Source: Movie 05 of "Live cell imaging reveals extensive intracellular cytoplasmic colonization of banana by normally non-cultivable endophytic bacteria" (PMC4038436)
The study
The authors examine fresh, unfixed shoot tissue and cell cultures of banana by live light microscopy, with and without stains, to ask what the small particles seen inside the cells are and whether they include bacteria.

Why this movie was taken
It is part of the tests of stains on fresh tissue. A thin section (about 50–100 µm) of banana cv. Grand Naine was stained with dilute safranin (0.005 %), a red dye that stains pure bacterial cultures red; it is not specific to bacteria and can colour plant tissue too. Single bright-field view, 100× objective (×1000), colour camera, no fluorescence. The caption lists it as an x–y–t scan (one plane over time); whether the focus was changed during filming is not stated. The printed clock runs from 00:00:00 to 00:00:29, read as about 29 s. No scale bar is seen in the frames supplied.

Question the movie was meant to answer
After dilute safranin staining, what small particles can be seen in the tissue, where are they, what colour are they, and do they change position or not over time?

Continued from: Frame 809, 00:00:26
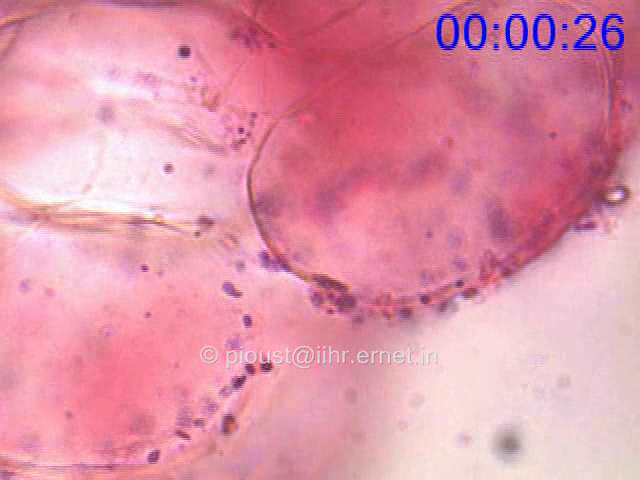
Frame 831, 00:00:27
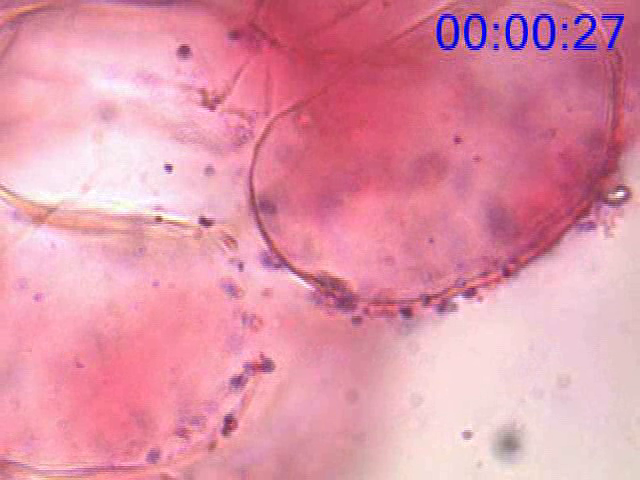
The strongly stained cell carries separate bodies along the outer side of its lower wall, and the sharpening wall now makes their placement clearer. Several sit just beyond the wall's layered edge and keep their order, strengthening attachment to the outer surface. Bodies touching the wall line could still lie at another depth. Inside this cell, the arc stays blurred; a small dark body emerges and shifts only slightly while another fades, so neither has travelled across the cell.

In the lower cell, a loose body beneath the upper wall drifts about two body-widths toward it while paling, and a tiny one appears below and moves a short way differently. Brownian motion at changing depths is sufficient, though weak swimming is not excluded. The upper marginal chain pales in place as reddish neighbours emerge beside it, so this is neither dye loss nor division.

Grains near the clear cell's folds blur as the fold edges sharpen, placing them at slightly different depths.

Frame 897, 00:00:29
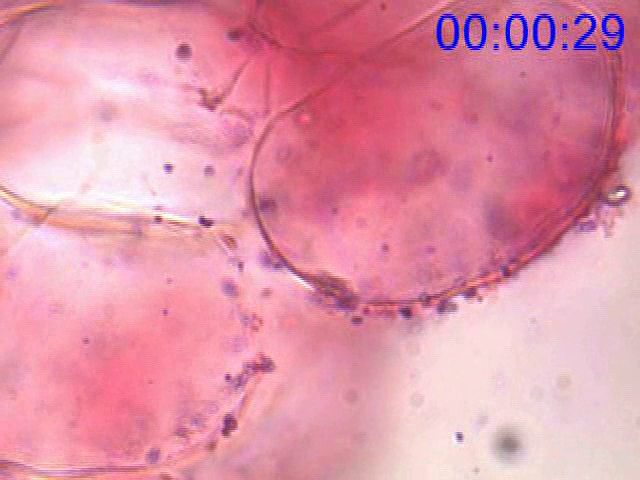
The strongly stained cell's interior is fluid at the depth now in focus, most simply vacuolar sap. One dark body drifts unevenly by about two body-widths as it pales. A smaller neighbour wanders away, turns and steps back, while a third hovers and another near the lower wall jitters and darkens. Across this cell's loose bodies, successive quarter-second steps keep no common direction, as Brownian motion predicts and streaming does not. Loose bodies are seen mainly where the outline is sharp, and held ones dominate at the level of the arc, which fits a fluid interior inside a held outer layer.

Along the outer wall, the row keeps its order, consistent with attachment. A free body outside the tissue also steps back and forth, so the same jitter occurs without a cell around it.

In the lower cell, a small dark body comes away from the edge of a marginal clump and shifts by about its own width in less than a second while focus is nearly steady. It was probably a loose body beside or over the clump, not a product of division.

Overall, purple to reddish bodies include fixed and loose populations, inside and outside cells. Most loose paths are random, with a few short drifts one way. No streaming or division was seen, but neither stain nor motion identifies them as bacteria or organelles.

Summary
These large, rounded banana cells, probably parenchyma, hold small safranin-stained bodies in two states: fixed, and free in fluid. Focus moved one way until about 8 s, back past the starting level to about 21 s, and back again to about 28 s, so many bodies were hidden and revealed rather than lost and made. Fixed bodies line the lower cell's margin (0–3 s, again 11–13 s), the outer side of the strongly stained cell's lower wall (10–11 s, 29 s), and an arc and granular mesh within that cell's outline (16–24 s). At matching focal levels the same bodies return in the same places. They are probably lodged in peripheral cytoplasm or stuck to membrane or wall.

Loose bodies wander in the lower cell throughout, in the strongly stained cell from the first seconds (clearest at 0–14 s and 26–29 s, when its outline is near focus), in the clear cell, and outside the tissue. Their mean squared displacement grows nearly in proportion to time for about a second, and successive steps keep little or no common direction in the two stained cells. This fits Brownian motion, probably in vacuolar sap when inside cells. A few travel farther one way: along the clear cell's wall (0–6 s), below a stacked pair in the lower cell (20–23 s), and several together near the junction (24–25 s), most simply slight fluid drift, though weak swimming is not excluded. No streaming or division was seen. Cell viability is unknown.

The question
Partly answered. Round, oval, paired or clustered bodies, with finer grains, stain dark purple to reddish. They lie along cell margins (0 s), over cell interiors (17 and 24 s), on or near the outer wall (10 and 29 s), and in the surrounding fluid (24 and 29 s). Many hold position, as the matching focal levels at 11 and 29 s and at 17 and 24 s show. Others move: a pair separates at 3–5 s, a body moves two to three widths within the three-cell junction at 24–25 s, and several wander in the strongly stained cell at 0–3 s and 27–29 s. Depth remains uncertain, so some may only overlie cells. Stain, form and motion do not show whether they are bacteria or organelles; in the same cultivar, earlier work reported mostly non-motile and occasionally motile bacteria between wall and membrane (PMC4455319).

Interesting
1. The arc and mesh (16–24 s) combine larger bodies with finer grains, without streaming. This could be arrested cytoplasm carrying plastids or oil bodies among smaller organelles, or bacteria lodged there. Fixity: fairly sure; identity: unsure. Test with fluorescein diacetate for viability, organelle and lipid dyes, and 16S rRNA in situ hybridisation.

2. A row of bodies holds to the outer face of the strongly stained cell's wall (10, 27–29 s). It could be debris from cut cells, or bacteria on the wall. Attachment is likely; origin is unknown. Test with washed sections, sterile mounts, confocal stacks with wall and DNA stains, and electron microscopy.

3. Some bodies switch between light red and dark purple in place (20, 23, 26 s). One marginal body goes from dark purple (0–14 s) to light red (17–24 s) and back to dark (26 s) as focus leaves and returns, so apparent colour classes partly reflect focus. Fairly sure. Test by recording calibrated focal stacks of single bodies, with spectra, and comparing pure bacteria and isolated organelles at the same dye dose.

4. A few bodies travel about three to four widths one way in one to three seconds (20–25 s), against about one width in two seconds for a typical loose body in the lower cell. Shared direction near the junction points to fluid drift; cause unsure. Test by filming at fixed focus with inert beads in the mount, and after killing any bacteria.

